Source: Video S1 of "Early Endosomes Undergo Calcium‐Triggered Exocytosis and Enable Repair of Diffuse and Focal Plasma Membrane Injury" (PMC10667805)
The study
The authors injure the plasma membrane of cultured mammalian cells (C2C12 mouse myoblasts), either at one spot with a pulsed laser or diffusely with the pore-forming toxin streptolysin O, and use time-lapse imaging to follow membrane trafficking during repair.

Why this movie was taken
It follows early endosomes in a live cell given a focal mechanical injury by a laser pulse-induced cavitation bubble. The cell expresses Rab5-GFP, a marker of early endosomes, shown in greyscale (488 nm excitation). Imaging is by TIRF at the membrane-coverslip interface, with a penetration depth of 150 nm, so only fluorescence close to the coverslip is excited. Single panel, one cell, labelled "Rab5 (early endosomes)" in part of the movie. Acquired at 5 Hz; the injury is made at the lower left corner at 4.8 s. The printed clock runs from 0 to about 21.4 s. Scale bar 10 µm.

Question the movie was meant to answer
Does the Rab5-GFP signal near the coverslip change after a focal laser injury and, if so, how, how soon and where?

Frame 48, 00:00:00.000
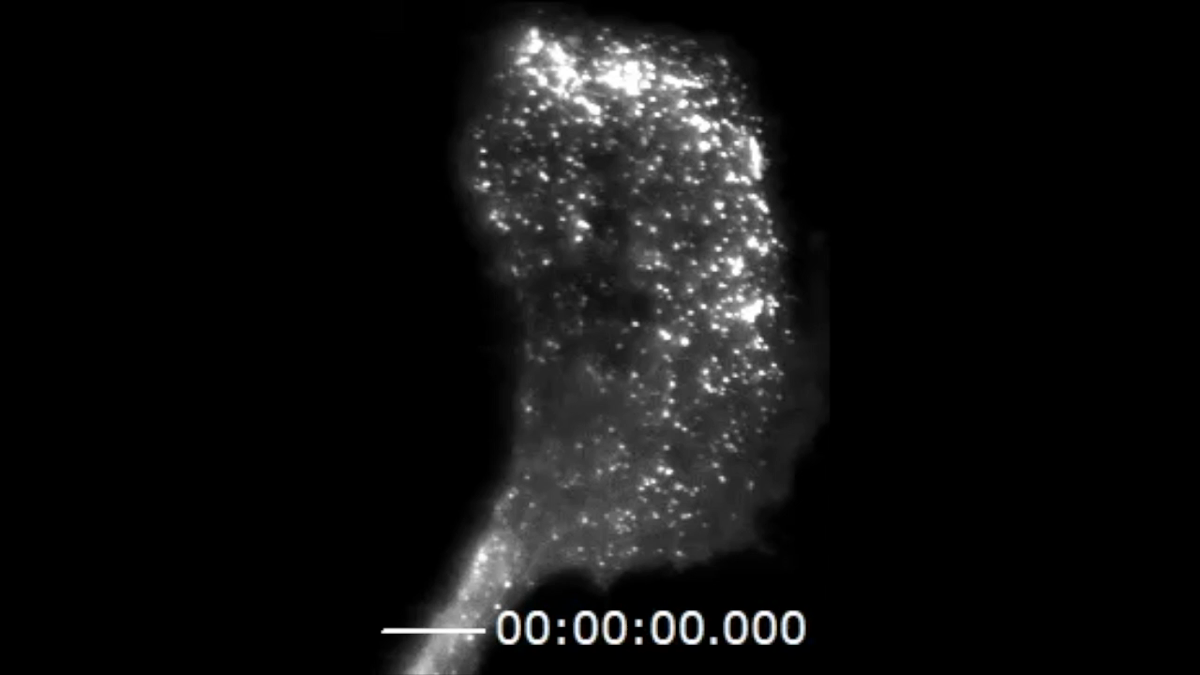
The cell is an intact C2C12 myoblast with a broad body and a narrow process running toward the corner where the laser will strike. Its early endosomes are marked by Rab5-GFP. Rab5 is a small GTPase that, when GTP-bound, sits on early endosome membranes and recruits effectors for tethering, fusion and PI3P production, so that incoming endocytic vesicles merge and their cargo is sorted for recycling or degradation. GDP-bound Rab5 is extracted into the cytosol by GDI.

Both pools are probably visible here: hundreds of discrete puncta are endosomes within a few hundred nanometres of the basal membrane, and the haze between them is likely cytosolic Rab5. Endosomes crowd into merged clusters at the end of the body farthest from the process and along one flank, and thin out in central dark patches, where the nucleus or weak adhesion may keep them away from the coverslip. The process has a strong diffuse signal and few resolved puncta.

Injury will let calcium in and demand rapid resealing. The test is whether endosomes then gather, disappear or stay put, near the wound or cell-wide. Because TIRF sees only this thin layer, a loss could mean fusion, Rab5 release or movement away from the membrane. This frame is the uninjured baseline.

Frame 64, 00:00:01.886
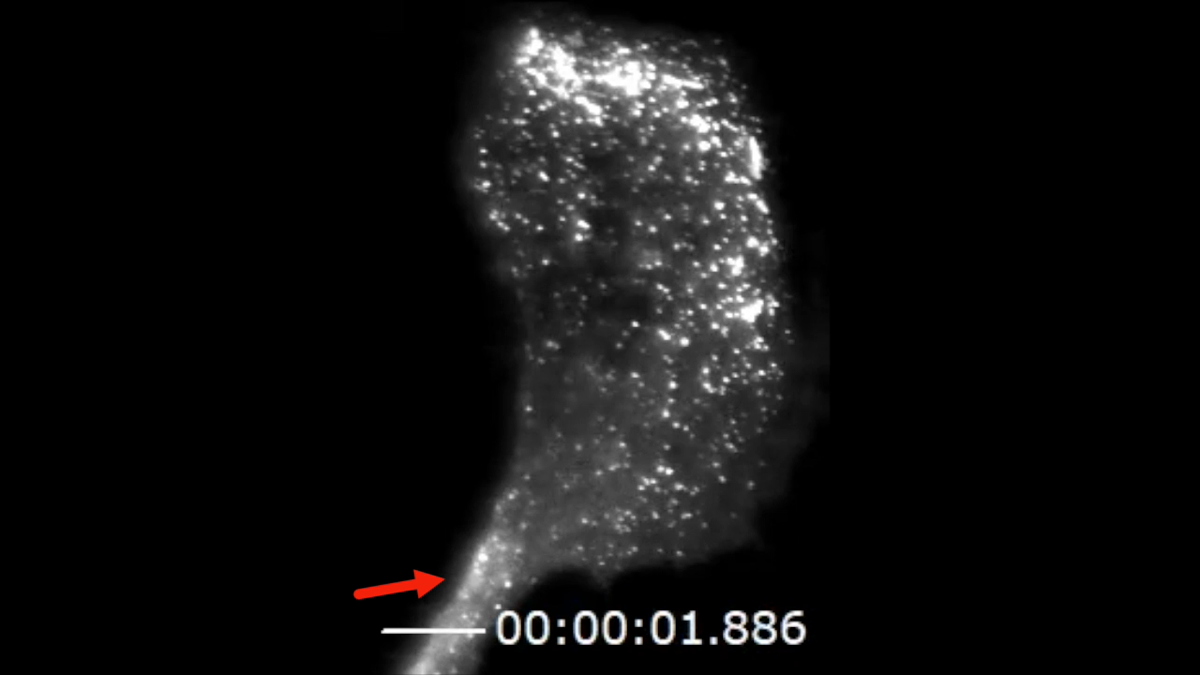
The cell is still uninjured, and its early endosome population is steady. Nearly all Rab5-GFP puncta can be matched one to one over these 1.9 s, with only slight shifts and flickers in brightness: at most about 5% fall below half their brightness in any part of the cell. The clusters at the far end and along the flank keep their shape.

In other cells, GFP-Rab5 endosomes mostly move short distances, with occasional long dynein-driven runs in bursts of up to about 8 µm/s [PMC3167862]. Hardly any endosome here makes such a run, so most are probably confined by cortical actin or tethered near the basal membrane. Steady brightness fits a balance between Rab5 loading and GDI extraction, though turnover itself is not visible.

The arrow probably marks the coming injury site, on the process near its junction with the body. That region has abundant diffuse Rab5 and a few puncta, with no gathering yet. This stability means that a widespread loss or displacement of puncta within seconds of injury would stand out from normal endosome motion.

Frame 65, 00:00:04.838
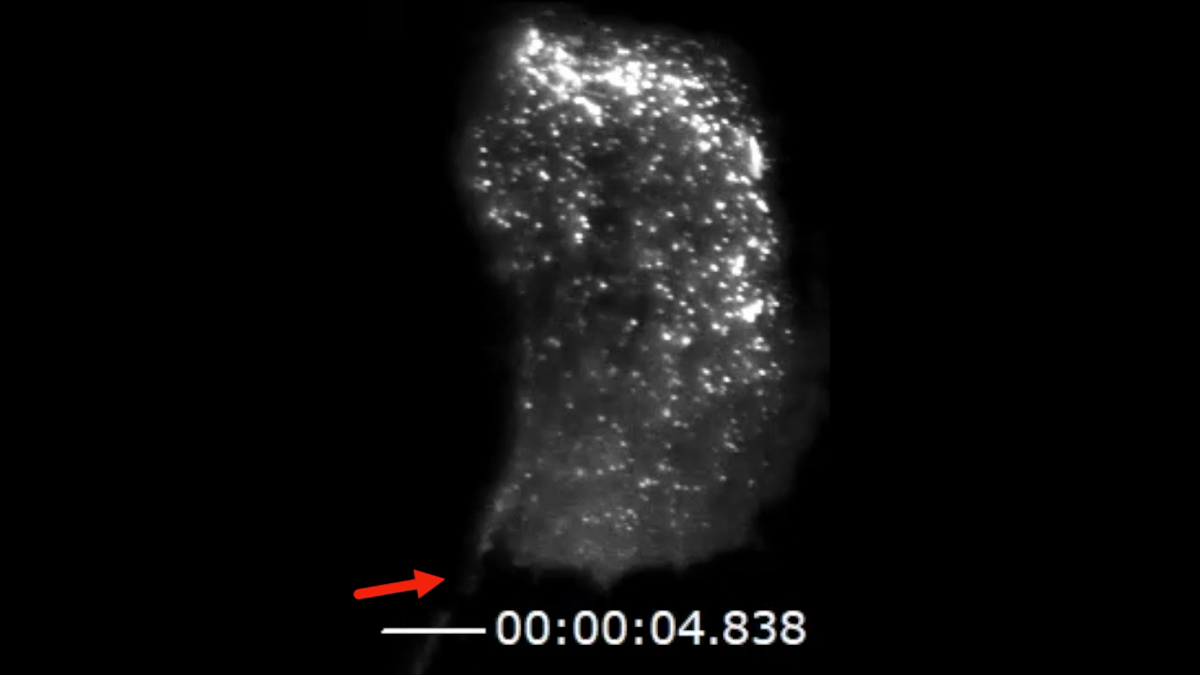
The laser shot has just torn the cell at the arrow, confirming the process as the wound site. Its broad Rab5-GFP signal and puncta are gone, leaving a faint strand along the outer edge and a ragged end on the body. A cavitation bubble grows and collapses within microseconds to tens of microseconds, so this loss is probably mechanical: shear ripped the process or lifted it out of the thin TIRF layer, spilling some cytosol. It is too early to read it as endosome trafficking.

The clock skips the last 3 s before this frame, so earlier change in the body cannot be separated from the shot. Across that gap about 30% of puncta 10-30 µm from the wound dim below half or vanish, against about 13% at 30-40 µm and 7% beyond. That gradient suggests a jolt or a very fast first response near the breach, although some endosomes may have moved while unseen. Diffuse Rab5 persists there, so the body has not visibly drained, and the far endosome clusters are nearly unchanged.

Calcium is presumably now entering through the breach, but no cell-wide Rab5 response has appeared and no endosomes have gathered at the wound. Any such response must therefore develop later than the tear itself.

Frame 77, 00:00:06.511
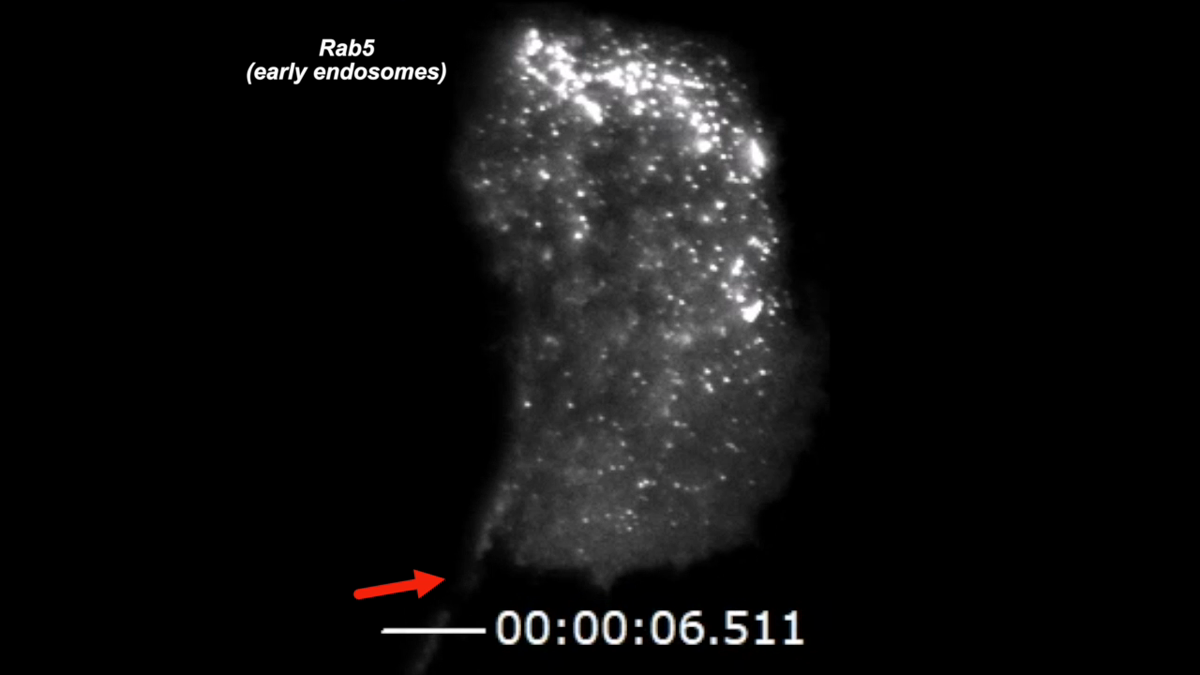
The injured cell is now losing early endosomes from its basal cortex far beyond the wound. Within about 1.7 s, many Rab5-GFP puncta in the mid-body and the far lobe fade in place, about a third of those 30-40 µm from the tear. The response spreads outward: diffuse Rab5 starts rising near 5.4 s at 25-35 µm from the wound and near 6.3 s at 35-45 µm, roughly 10 µm/s, and beyond 25 µm puncta nearer the wound tend to fade earlier, though with much scatter. That fits a calcium wave, though calcium is not imaged.

The haze rises as the puncta fade, filling former dark patches, but not in the wound-side body, where few puncta are being lost. That favours release of Rab5 from endosomes, either by extraction or after they fuse with the plasma membrane, over simple withdrawal from the coverslip. Individual fusion events are not resolved, and some upward movement remains possible. Sharp surviving puncta argue against a focus shift.

The densest far-end clusters and most of the remaining puncta within about 20 µm of the wound persist, so the response is incomplete. A bright cluster on the far flank is only now brightening and gaining a halo. No endosomes stream toward the tear.

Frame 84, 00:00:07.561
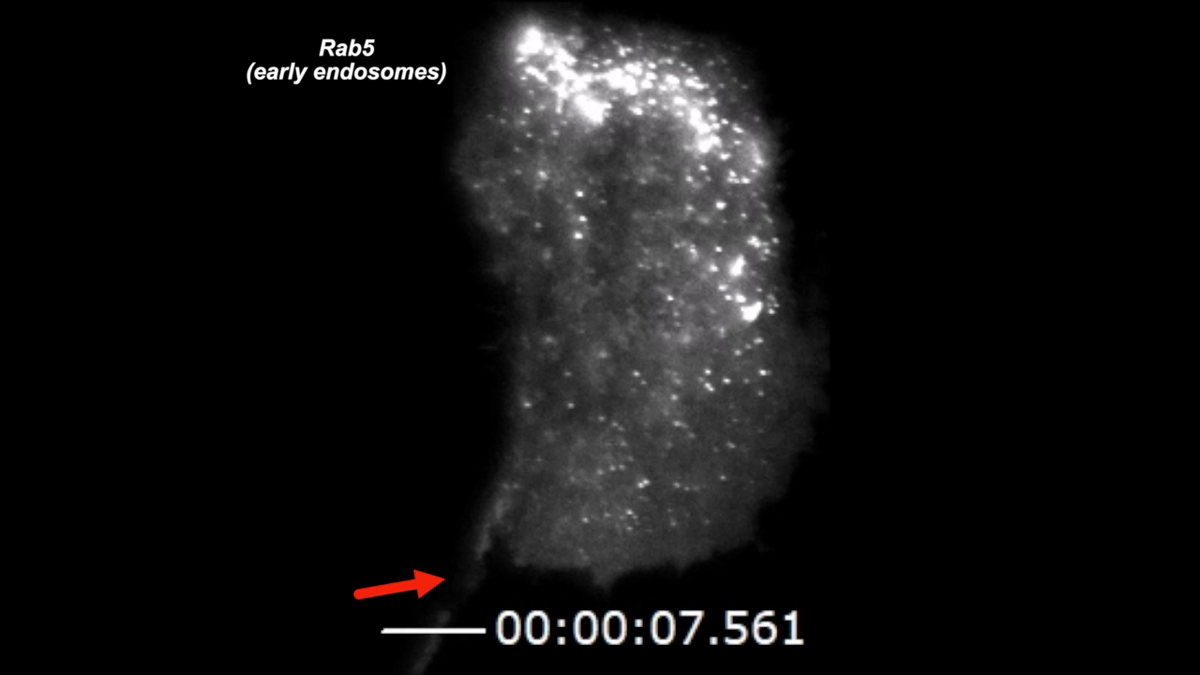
The injured cell's early endosome response has now reached the far end of the body, about 50 µm from the wound and under 3 s after the tear; diffuse Rab5 there starts rising at about 7.3 s. A bright endosome cluster on the far flank, which had already brightened and gained a halo by 6.3-6.5 s, loses most of its compact core over the following second and leaves a soft haze, while puncta beside it stay sharp. That selectivity argues against bleaching or defocus. Spread of Rab5-GFP into cytosol or along the plasma membrane after fusion would fit, as would a short retreat from the coverslip.

The large far-end clusters instead brighten, swell and blur together. They may be releasing Rab5 locally, packing together, or being pressed toward the coverslip as the cortex contracts; brightening alone does not show fusion with one another.

Scattered puncta in the lobe and mid-body keep fading in place, yet nearly all the remaining ones within 20 µm of the wound persist, so closeness to the tear does not decide an endosome's fate. Position, docking state or calcium sensitivity may matter. Still no endosomes move toward the wound.

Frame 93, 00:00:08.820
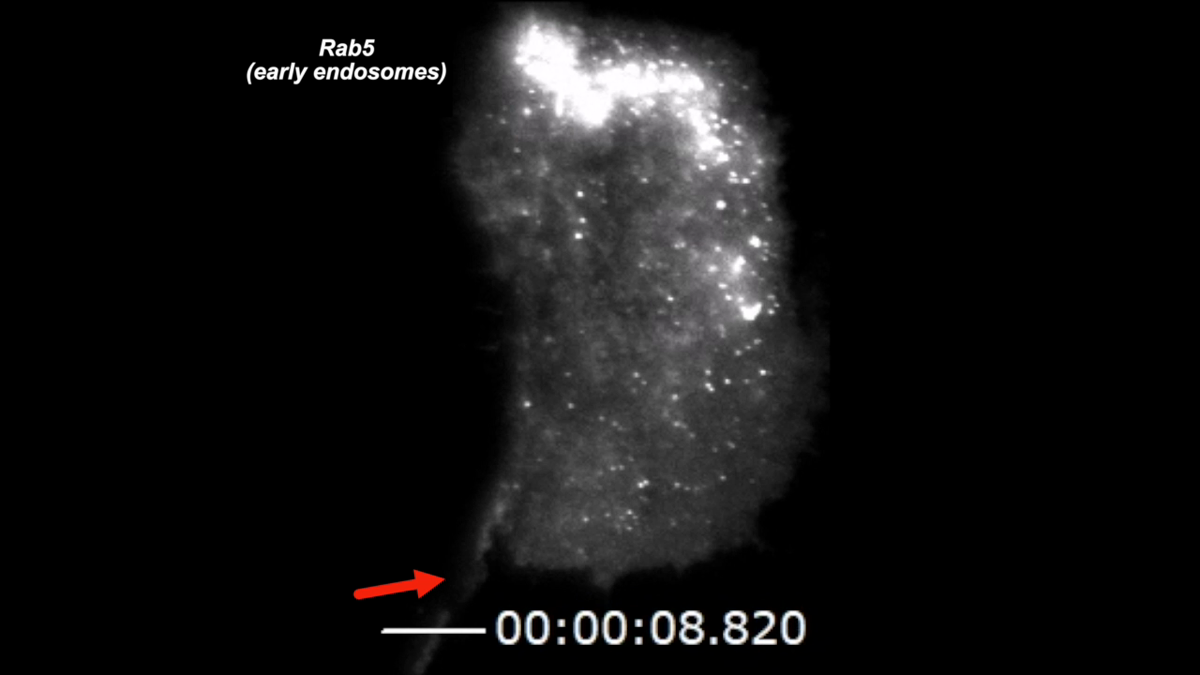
The injured cell's early endosome response is now splitting: the far-end clusters keep gaining Rab5-GFP signal near the coverslip, while scattered endosomes continue a slower loss. Over 1.3 s, the clusters brighten progressively and merge into a nearly continuous saturated band, hiding endosomes that were separate before. More endosomes may be descending into the TIRF layer, the cortex may be pressing them down, or Rab5 may be loading onto them. The cell outline barely moves, which weakens whole-cell contraction but not a local squeeze. Saturation and glare prevent reading this as endosome-endosome fusion.

The haze left by the dispersed far-flank cluster fades, as expected if released Rab5-GFP dilutes into cytosol or membrane, although retreat from the coverslip remains possible. A soft halo also grows around another flank cluster nearer the mid-body, perhaps a similar release.

Several lobe and mid-body puncta dim in place, but a central row and many near the wound stay sharp and fixed. The torn edge is unchanged and gathers no endosomes, so 4 s after injury the visible response remains cell-wide rather than directed to the breach.

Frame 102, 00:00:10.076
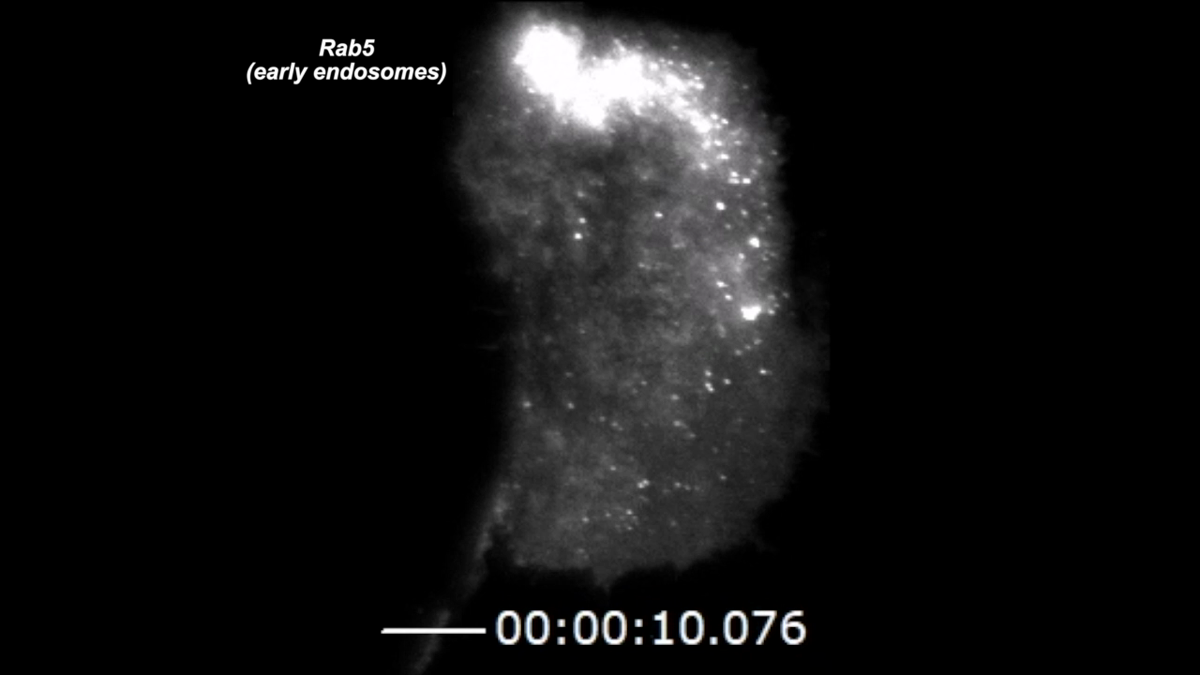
The injured cell's large far-end cluster is now diverging: its main mass still gains Rab5-GFP signal, while its arm begins to lose it. The main mass brightens and spreads further and becomes rounder, so whatever delivers, loads or presses Rab5 toward the membrane there is still under way. Along the far flank, the arm of the saturated band thins into haze and separate puncta. Rab5-GFP may be leaving the arm by release or plasma membrane fusion, or endosomes there may be retreating from the coverslip or shifting into the main mass.

Near the mid-body, the flank cluster that had developed a halo loses most of its core, while bright endosomes beside it hold their place. This strengthens the case for selective, staggered loss. One member of the central row that had seemed resistant also fades, so surviving early does not mean lasting protection. A new punctum appears near it at about 9.2 s and persists, probably an endosome entering the TIRF layer, so traffic toward the cortex has not stopped.

Near the wound, puncta mostly stay fixed, some dimmer, and the torn edge still recruits none about 5 s after injury.

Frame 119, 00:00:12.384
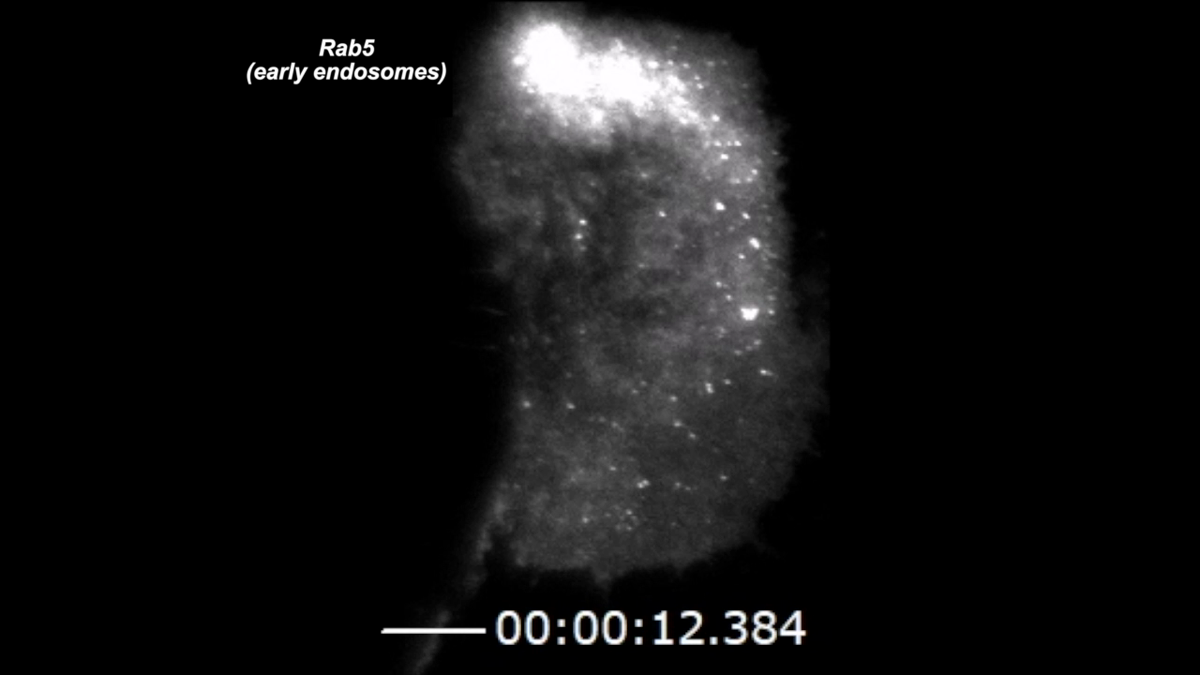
The injured cell's early endosome loss is slowing in the scattered population but continues inside the large far-end cluster. Over 2.3 s, the cluster's inward-facing lobe goes from saturated to a soft haze with a few bright remnants, and more of the flank arm blurs, while the core at the far end stays saturated. Dense endosome groups therefore seem to respond later and piecemeal, from their margins. Rab5 release, plasma membrane fusion or retreat from the coverslip could each explain this.

Along the flank, a close pair of endosomes brightens within about 0.5 s, gains a local halo, then dims. That sequence suits approach to the membrane followed by release or fusion, but Rab5 sits on the cytosolic face, so its spread alone cannot prove fusion.

Many remaining puncta hold position, including two in the central row, the bright flank cluster and most near the wound, so a resistant subset is probably emerging. More than 7 s after injury, the torn edge still gathers no endosomes.

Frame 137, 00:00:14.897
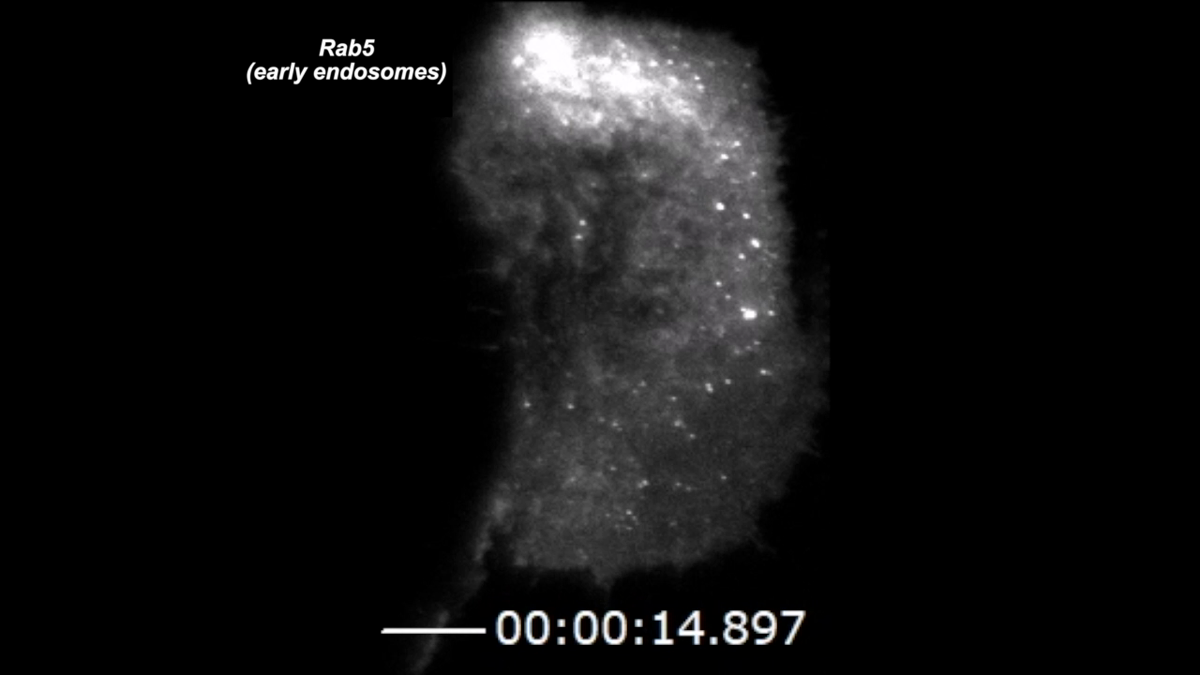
The injured cell's early endosome response is now winding down, with steady loss from the far-end cluster and only occasional losses elsewhere. Over 2.5 s the cluster's saturated band shrinks to less than half its area and separates into two bright cores with texture between them, and its flank arm dims gradually. The haze around it thins without a matching rise in the rest of the cell, so Rab5-GFP may be dispersing into a large cytosolic pool, or endosomes may be leaving the TIRF layer. Some bleaching could add to this gradual dimming.

The mid-body endosome that arrived at about 9.2 s fades out in stages over about 1.5-2 s while its neighbours stay sharp, so it stayed near the membrane for only 4-5 s. A staged fade fits gradual Rab5 loss or retreat from the coverslip more easily than a single sudden event, but no spreading flash is resolved that would identify or exclude fusion.

The central pair, the bright flank cluster and many flank puncta hold position, strengthening the case for a resistant subset. Near the wound, a few puncta fade in place, and 10 s after injury the torn edge still gathers none.

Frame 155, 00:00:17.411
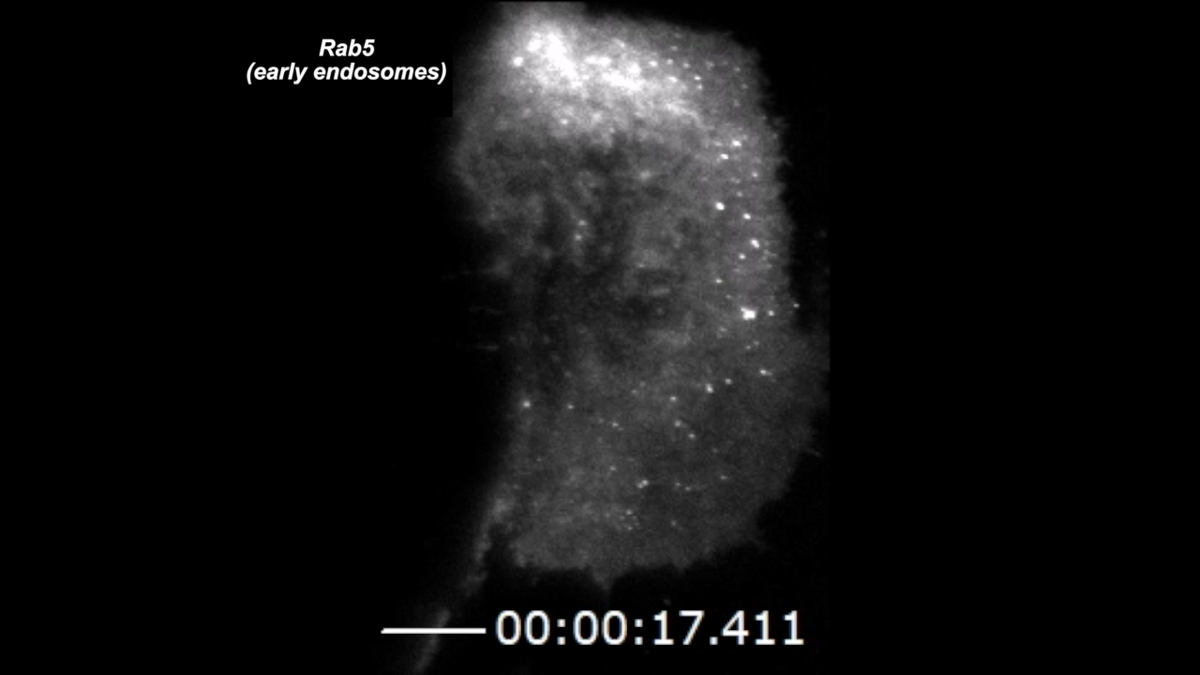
The injured cell is settling into a new state: its far-end cluster is still slowly losing Rab5-GFP signal near the coverslip, while scattered endosomes are now mostly stable. Over 2.5 s the cluster's saturated cores shrink, and separate puncta emerge from the glare. At least some endosomes there therefore kept their identity, which weakens the idea that the earlier brightening was wholesale fusion with one another. The gradual decline could reflect Rab5 release, retreat from the coverslip or relaxation of a local squeeze. Bleaching is probably minor, because many flank puncta keep their brightness.

Those flank endosomes and most puncta in the body near the wound barely move, as expected if they are tethered and either insensitive to the injury signal or no longer receiving it. Resistance is not absolute: the central pair dims, as do a few faint puncta nearer the wound. Nearly 13 s after injury, the torn edge still gathers no endosomes. Resealing itself cannot be judged from Rab5.

